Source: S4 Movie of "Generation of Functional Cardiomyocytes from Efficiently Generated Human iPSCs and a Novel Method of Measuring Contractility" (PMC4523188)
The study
The authors reprogram adult human skin fibroblasts and umbilical vein endothelial cells into induced pluripotent stem cells (iPSCs) with plasmid DNA plus mRNA, differentiate them towards cardiomyocytes, and measure contractility from video by frame-to-frame image cross-correlation (particle image velocimetry), without labels or contact.

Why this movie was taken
It is the day 10 recording in a series following one culture area on consecutive days (S2 to S4 Movies, days 8, 9 and 10). The text describes the filmed cells as derived from fibroblast iPSCs, though it gives different days for the movies than the captions. Single greyscale panel of unstained cells, so brightness reports no marker. Transmitted light (phase contrast or bright field, 5x or 10x; which is not stated). The methods give 10 frames per second and 30 s recordings; the exact span of this file is not stated. The paper's figure marks three areas in this field, but the frames carry no labels, clock or scale bar.

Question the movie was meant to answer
Does the tissue move during the recording, where and with what timing, and how do movements in different areas relate to each other?

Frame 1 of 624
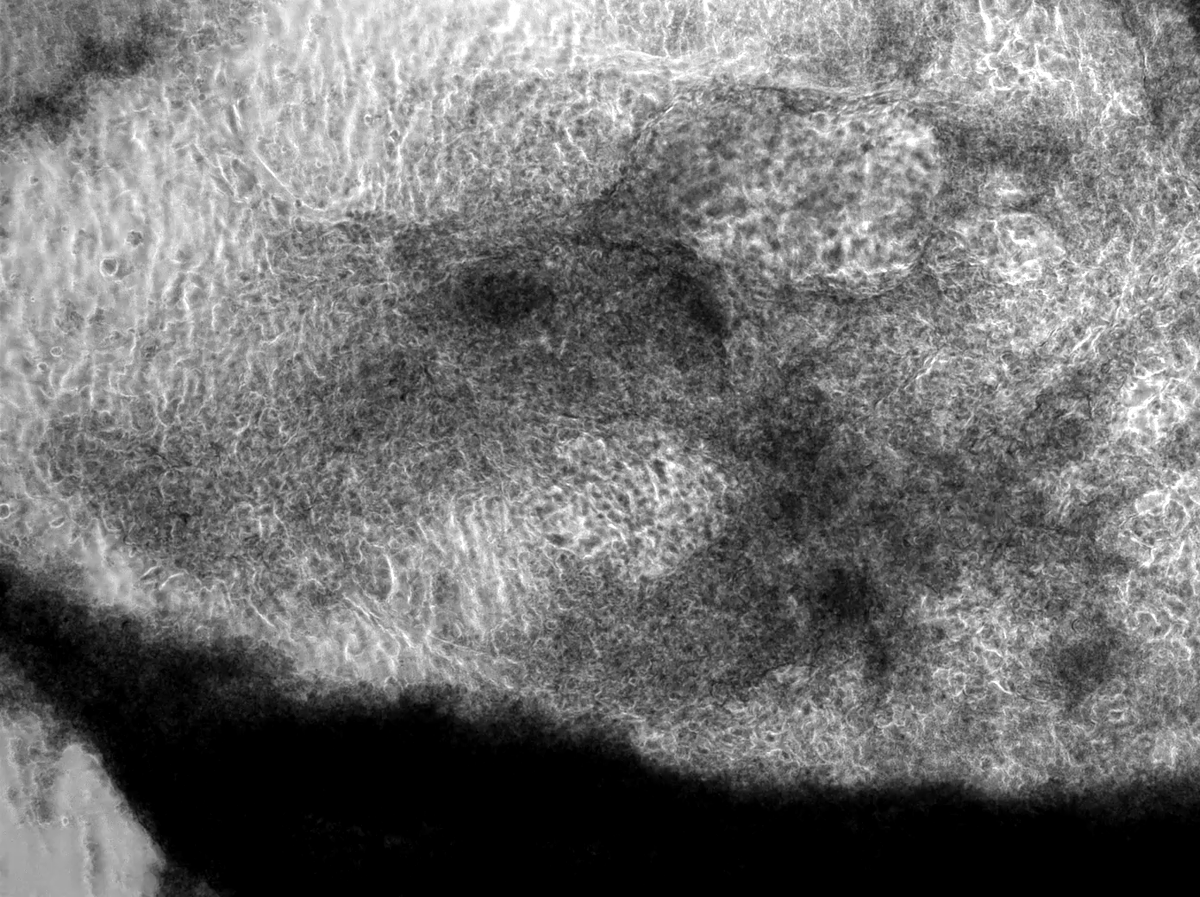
This culture is a mixed sheet of human cells, ten days along a path meant to turn fibroblast-derived iPSCs into heart muscle. In iPSC-derived cardiomyocytes studied elsewhere, some cells depolarise spontaneously, and the action potential spreads through gap junctions. Calcium enters through L-type channels and triggers more release from the sarcoplasmic reticulum. It binds troponin, and myosin then shortens the sarcomeres until calcium is pumped away and the cell relaxes. Because cells adhere to one another and to shared matrix, a beating cluster also drags non-muscle neighbours, so movement alone does not identify a cardiomyocyte. The recording tests whether this tissue moves, and whether its areas share one rhythm, as electrically coupled tissue would, or keep separate ones.

The tissue has grown unevenly. A dense ridge along its lower side passes almost no light, darker patches inside the sheet are probably multilayered, and thinner regions remain translucent. Two rounded, coarse-textured islands lie within the sheet, and aligned strands near the upper island may be stretched cells or matrix that could transmit force. No sarcomeres can be resolved and nothing is stained, so cell identity is open. One frame cannot show whether the tissue is contracted, relaxed or quiescent; it provides the reference position for later displacement.

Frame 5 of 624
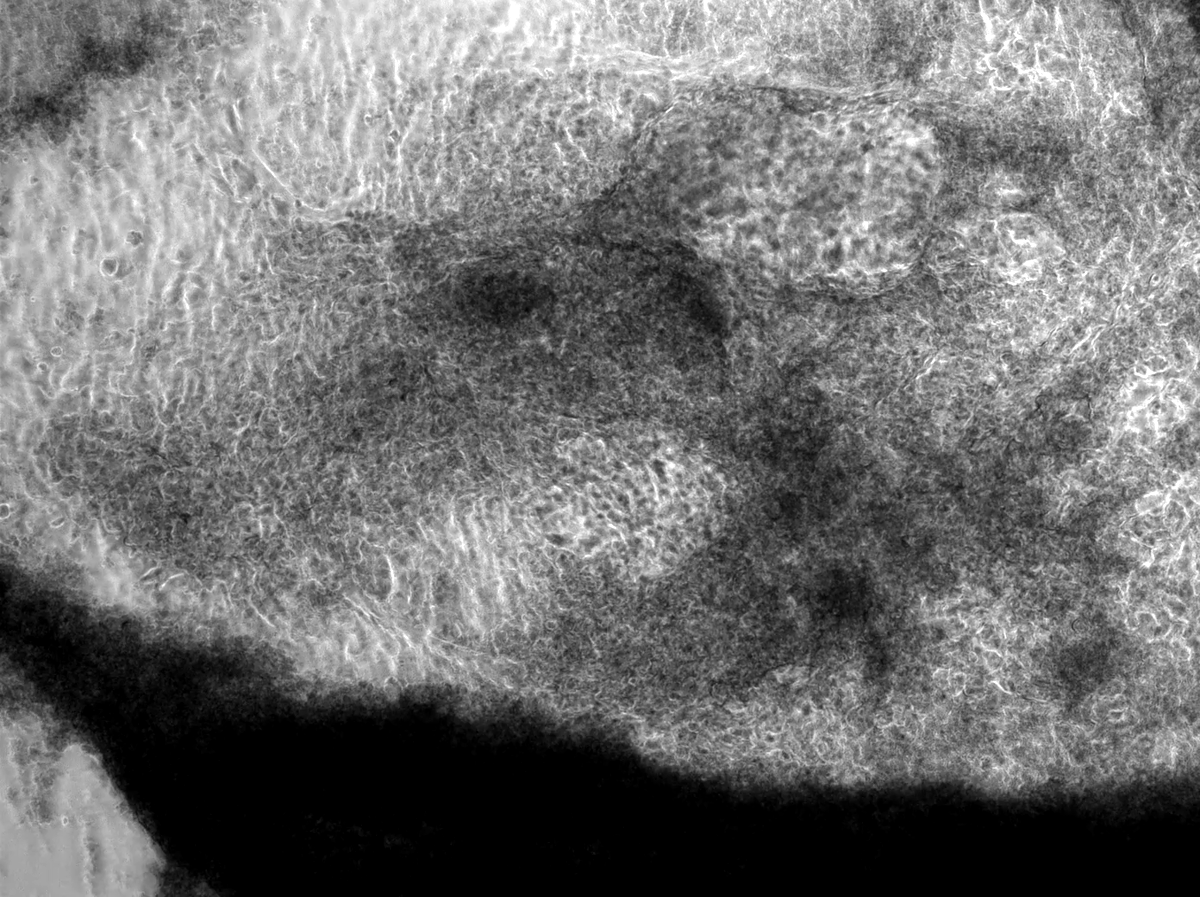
The tissue is probably finishing a relaxation that began before the recording. The dark, probably multilayered spot beside the lower coarse island slides back toward the island, the dense band on its far side moves the same way by about twice as much, and the strands at the far edge and the translucent, bubble-bearing margin creep by still smaller amounts. The movement shrinks between successive frames and has almost stopped by frame 5, while the islands, the opaque ridge and the cell-free background hold position, so this is not drift of the whole culture.

A decelerating glide fits cells and matrix recoiling after a pull: as cardiomyocytes clear calcium, myosin lets go and the stretched surroundings draw the sheet back, fast at first and then slowly. The first frame was therefore probably not a rest position. The start of a new pull would be expected to accelerate instead. Migration would be too slow for so few frames, although this file's true timing is uncertain. No shortening has been seen yet, so a heartbeat-like cycle is still an inference, and contracting cells cannot be separated from those being pulled.

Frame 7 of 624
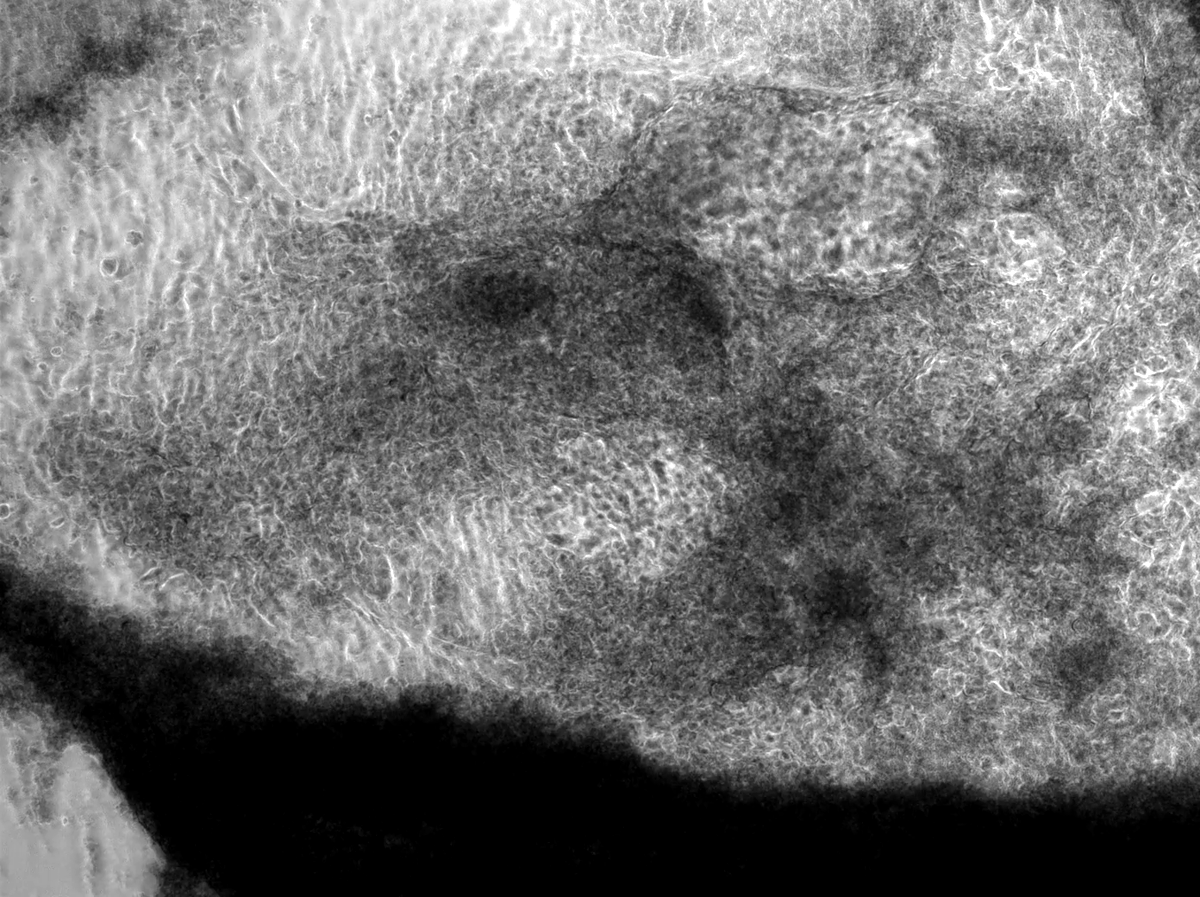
A new pull is starting, and it starts beside the lower coarse island. The dark, probably multilayered spot moves toward the island, the dense sheet between island and ridge darkens slightly, and the band on the spot's far side has barely begun to follow. The bubble-bearing margin, the dark region between the islands and the far strands are still at rest, so at this moment only one part of the tissue is active.

The spot now moves faster than in the preceding frames, when it was slowing down, which is what the onset of shortening would look like: in cardiomyocytes an action potential releases calcium within milliseconds and myosin then takes up force. The darkening fits cell layers bunching together, although a change in height or focus could add to it. If the 10 frames per second in the methods applies, the two frames since the last view cover about 0.2 s. Because the rest of the tissue is still, the spot is not being dragged from the margin; the contracting cells probably lie in the sheet between this spot and the ridge, toward which the spot moves. No repeat has been seen, so a rhythm cannot yet be assigned.

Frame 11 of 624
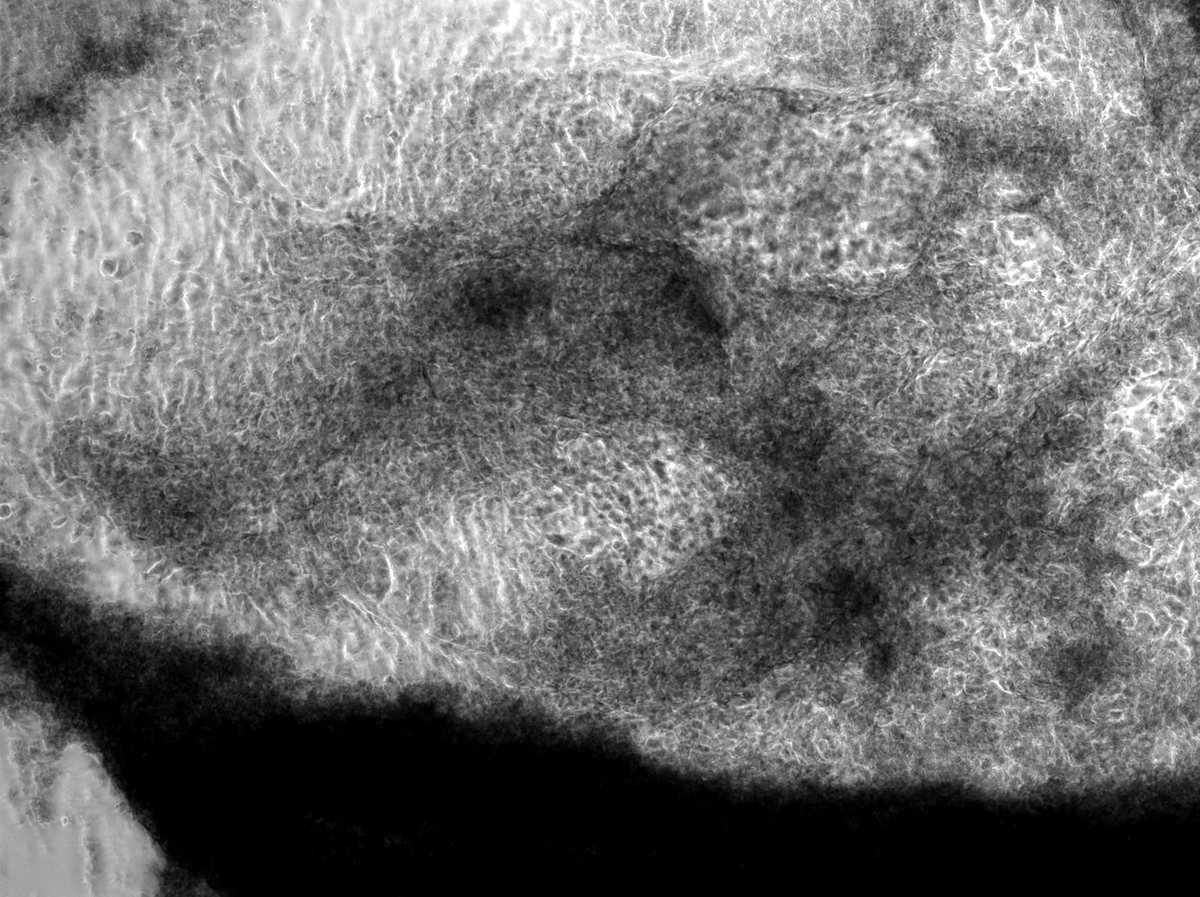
The pull has spread to the whole moving system, and beside the lower island it has already reversed. By frame 9 the patch at the bubble-bearing margin, the dark region between the islands and the far strands are all displaced and the dense sheets darken, after the lower-island area alone had begun to move at frame 7. By frame 11 the spot beside the lower island has swung away from the island, past its rest position, and ends farther out than it had been pulled in. The opaque ridge stays nearly put, and the islands shift by only about a third as much as the dense sheets.

Cardiomyocytes that shorten bunch the cell layers and may scatter more light, although height and focus could also darken them. Recoil alone should stop near the rest position in soft, strongly damped tissue, so the overshoot favours a second group of cells contracting on the far side of the spot; the band there is dark while the spot moves toward it. An onset that starts beside the lower island and reaches the margin within two frames would suit an impulse conducted from cell to cell, but one group stretching the next could look the same, and no repeat has been seen.

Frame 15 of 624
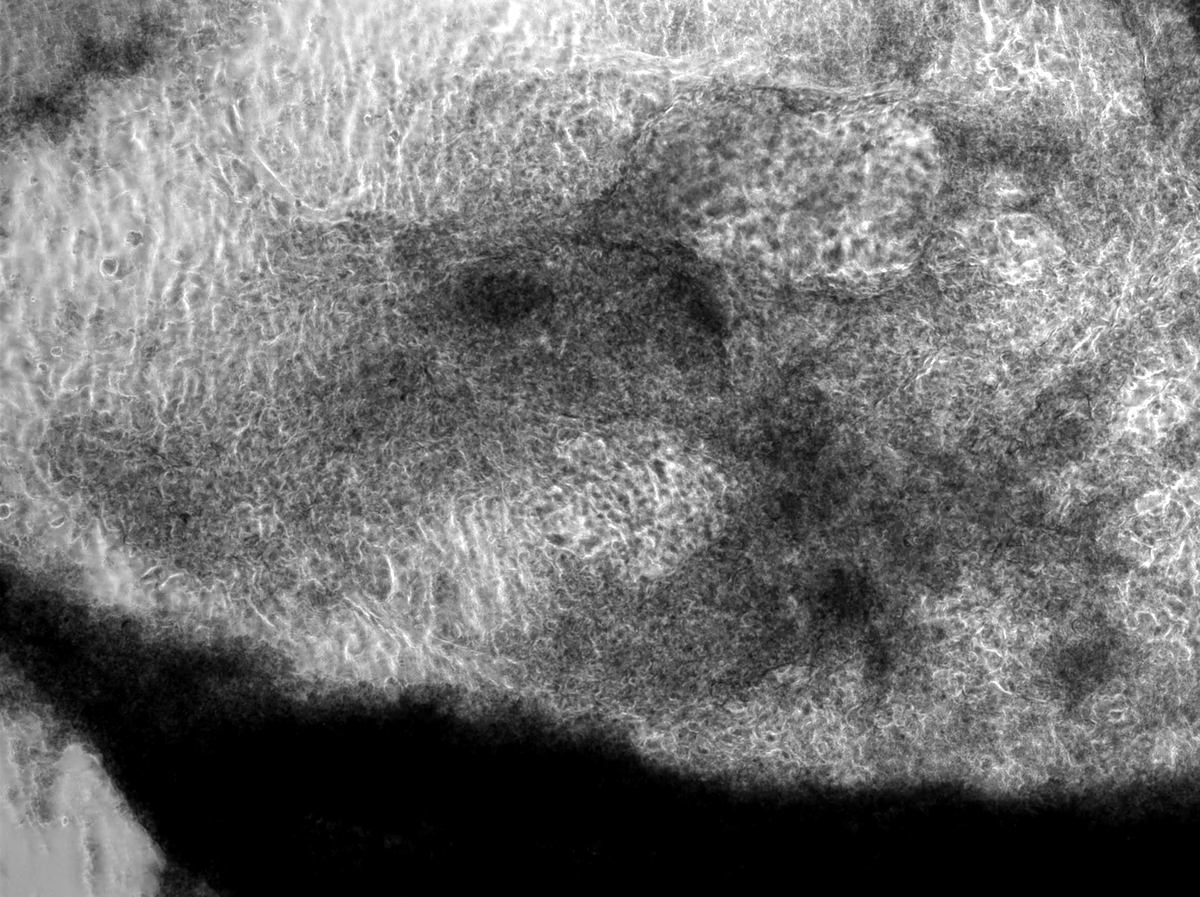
The tissue is relaxing everywhere. At the bubble-bearing margin the dense patch loses nearly all its extra darkness by frame 13 and is back at its resting form by frame 15; the dark focus farther in and the large dark spot between the islands return just as soon. Beside the lower island the change is larger and later: the dark spot, still far out on the side away from the island at frame 11, slides back most of the way toward its rest position by frame 15, and the band beyond it, which stayed dark longest, is the last to return. The islands settle back with the layers around them.

The margin patch lightens about as fast as it darkened, within roughly two frames, but a slow tail of movement follows over several more frames in the lower-island area. A quick release and a slow tail fit cardiomyocytes in which SERCA and the sodium-calcium exchanger clear most of the calcium and stretched matrix then creeps back, although neither calcium nor force is measured. The late return beyond the spot suits a group that contracted last. This tissue's position now closely matches its position in the first frame, so that frame was probably the same stage of a previous cycle. One complete cycle does not establish a rhythm.

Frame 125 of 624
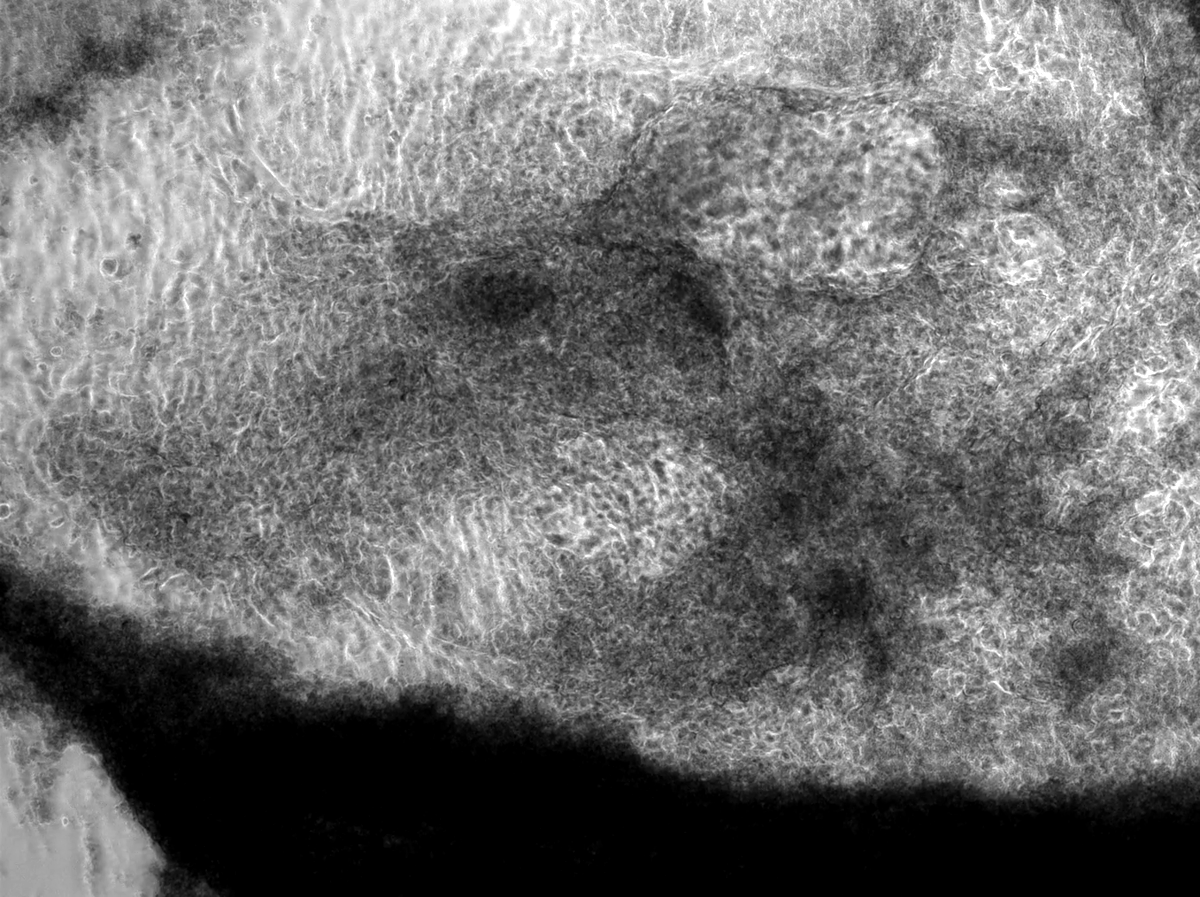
The tissue is beating repeatedly: nine beats have started since the opening frames, at 12 to 14 frame intervals, and between them the cells and matrix return to almost the same resting shape, with no visible net contracture, detachment or remodelling.

The latest cycle, about 13 frames long, shows three moving areas in order. The sheet beside the lower island pulls first, its dark spot shifting toward the island while the rest is still. About two frames later the patch near the bubble-bearing margin darkens and the dark region between the islands moves, the latter slightly behind. By then the lower-island spot is already swinging the other way, past rest, before settling. The opening beat had the same order, so it probably recurs.

Such a delay fits an action potential crossing immature or poorly coupled cardiomyocytes through gap junctions, though separate pacemakers or mechanical triggering remain possible. The repeated swing past rest supports two groups beside the lower island that contract in turn. Repeated recoil makes drift or migration untenable as the main explanation. At 10 frames per second the cycle would last 1.3 s, but 624 frames exceed the stated 30 s, so the true rate is uncertain.

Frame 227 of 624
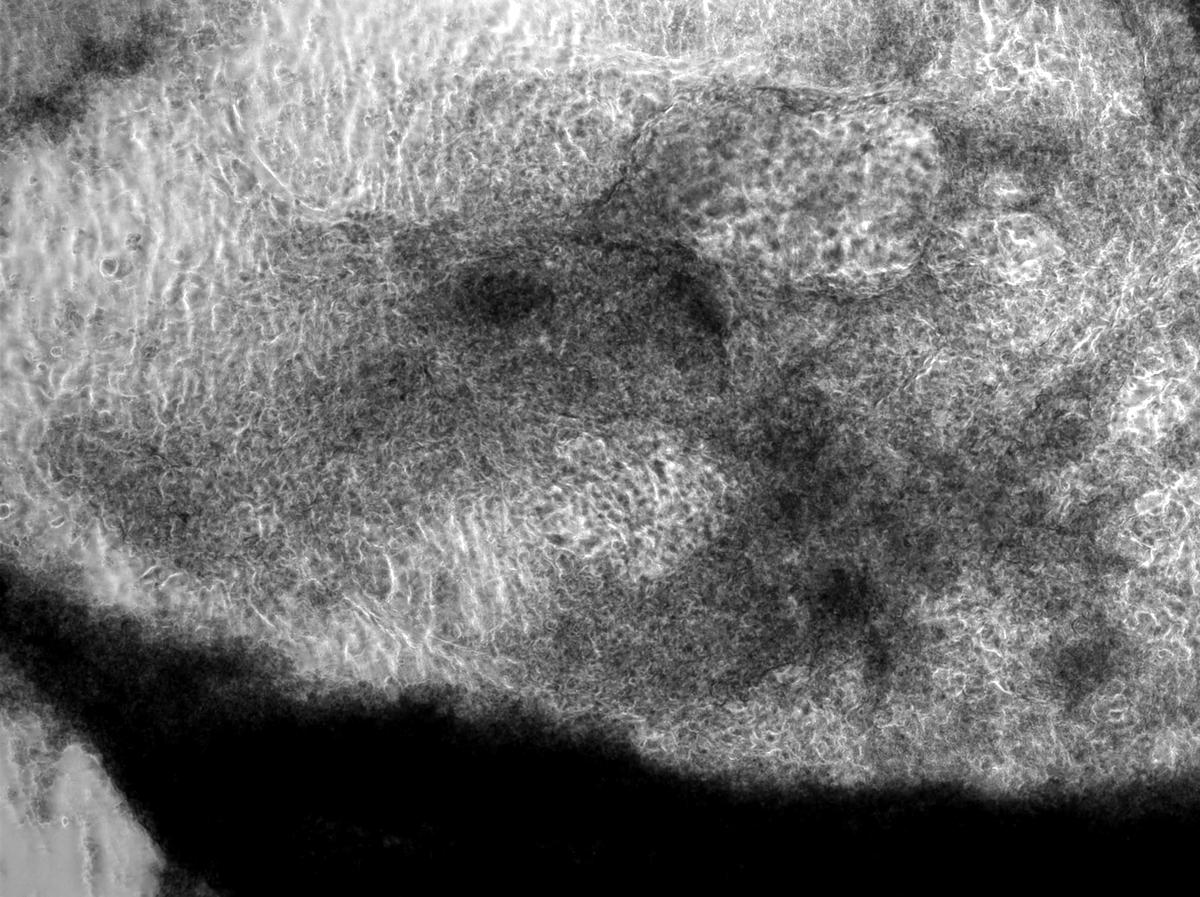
The tissue keeps beating with little visible change after eight more beats, averaging about 13 frames apart with single intervals from about 12 to 15. The islands, dense patches and ridge have the same resting form, so the cells still relax fully and show no obvious contracture or loss of attachment.

In the latest cycle the sheet is nearly still at first, then within two frames it pulls hard beside the lower island, while the margin patch and the dark region between the islands are only about halfway to their peak. Two frames later these two peak, and the lower-island spot has already been carried back past its rest position, dense and sharp, toward the band on its far side. All areas are near rest by the end.

The recurring order argues against independent pacemakers with clearly different rates, whose phases would drift. It favours one leading region driving the others, or coupled pacemakers. The lag in half-rise is about one frame. At 0.1 s per frame that is long: control iPSC-cardiomyocyte monolayers conduct at roughly 9 to 11 cm/s [PMC7844414], which would cover a few millimetres in a few hundredths of a second. A narrow or poorly coupled bridge is plausible, and mechanical triggering remains possible.

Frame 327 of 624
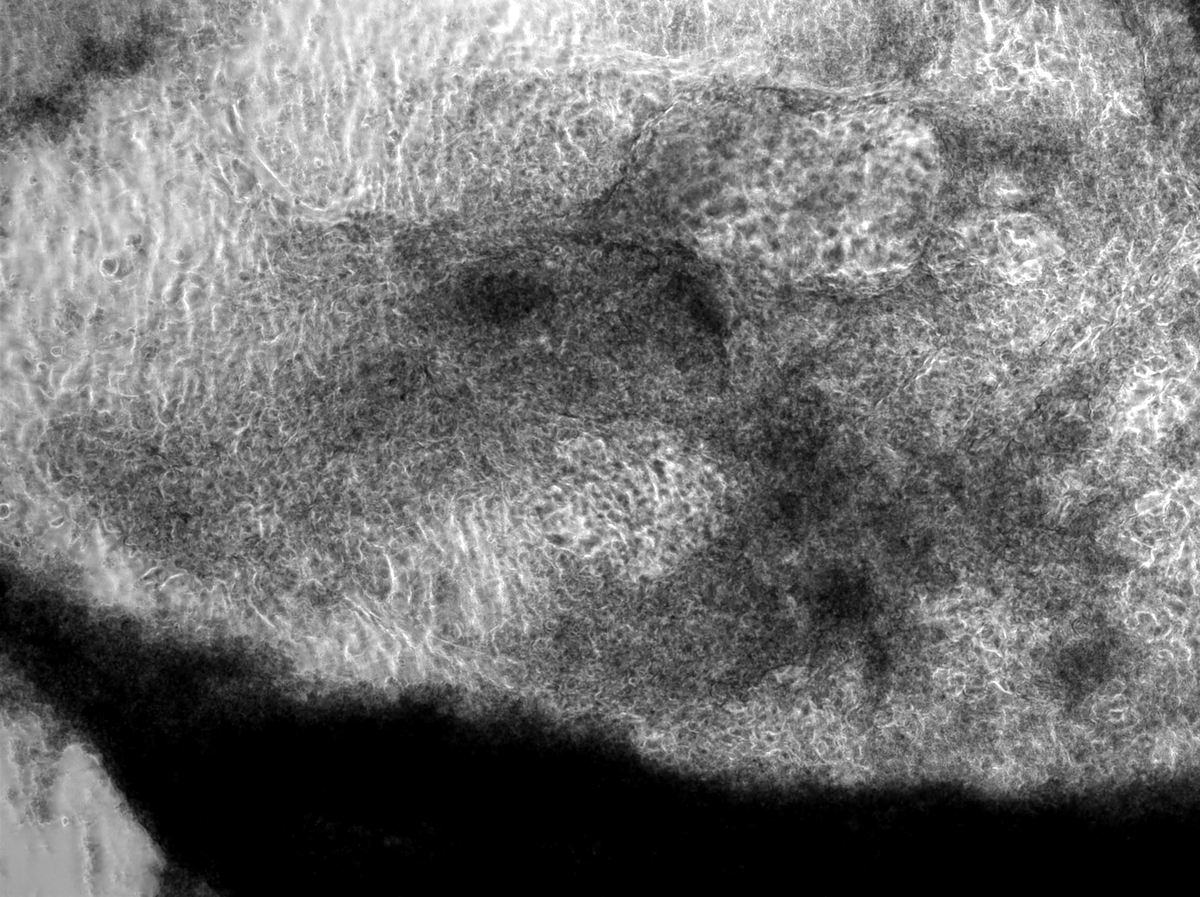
The tissue is still beating, seven more times at about 13 to 15 frame intervals, and relaxes to nearly the same shape as 100 frames earlier. There is no contracture or detachment, but the leading area has changed.

In the latest beat the patch near the bubble-bearing margin darkens and pulls first, at frame 315, and the dark region between the islands moves with it, while the sheet beside the lower island is still almost at rest. Two frames later the lower-island spot makes its full pull toward the island, and two frames after that it has swung past rest to the far side. All areas are back near rest by about frame 325 and stay quiet until this view. The margin fired early, roughly 12 frames after its previous beat instead of its usual 13 to 14.

An early beat starting in a different area suggests that the margin side has its own pacemaking cells, which on this occasion reached threshold before the impulse from the lower island arrived. In other cardiomyocyte cultures, from mouse, the site of origin also switches often [PMC9541716]. The lower area still beat only once, so the areas remain coupled, and the link works in both directions. Electrical conduction and stretch triggering both remain possible.

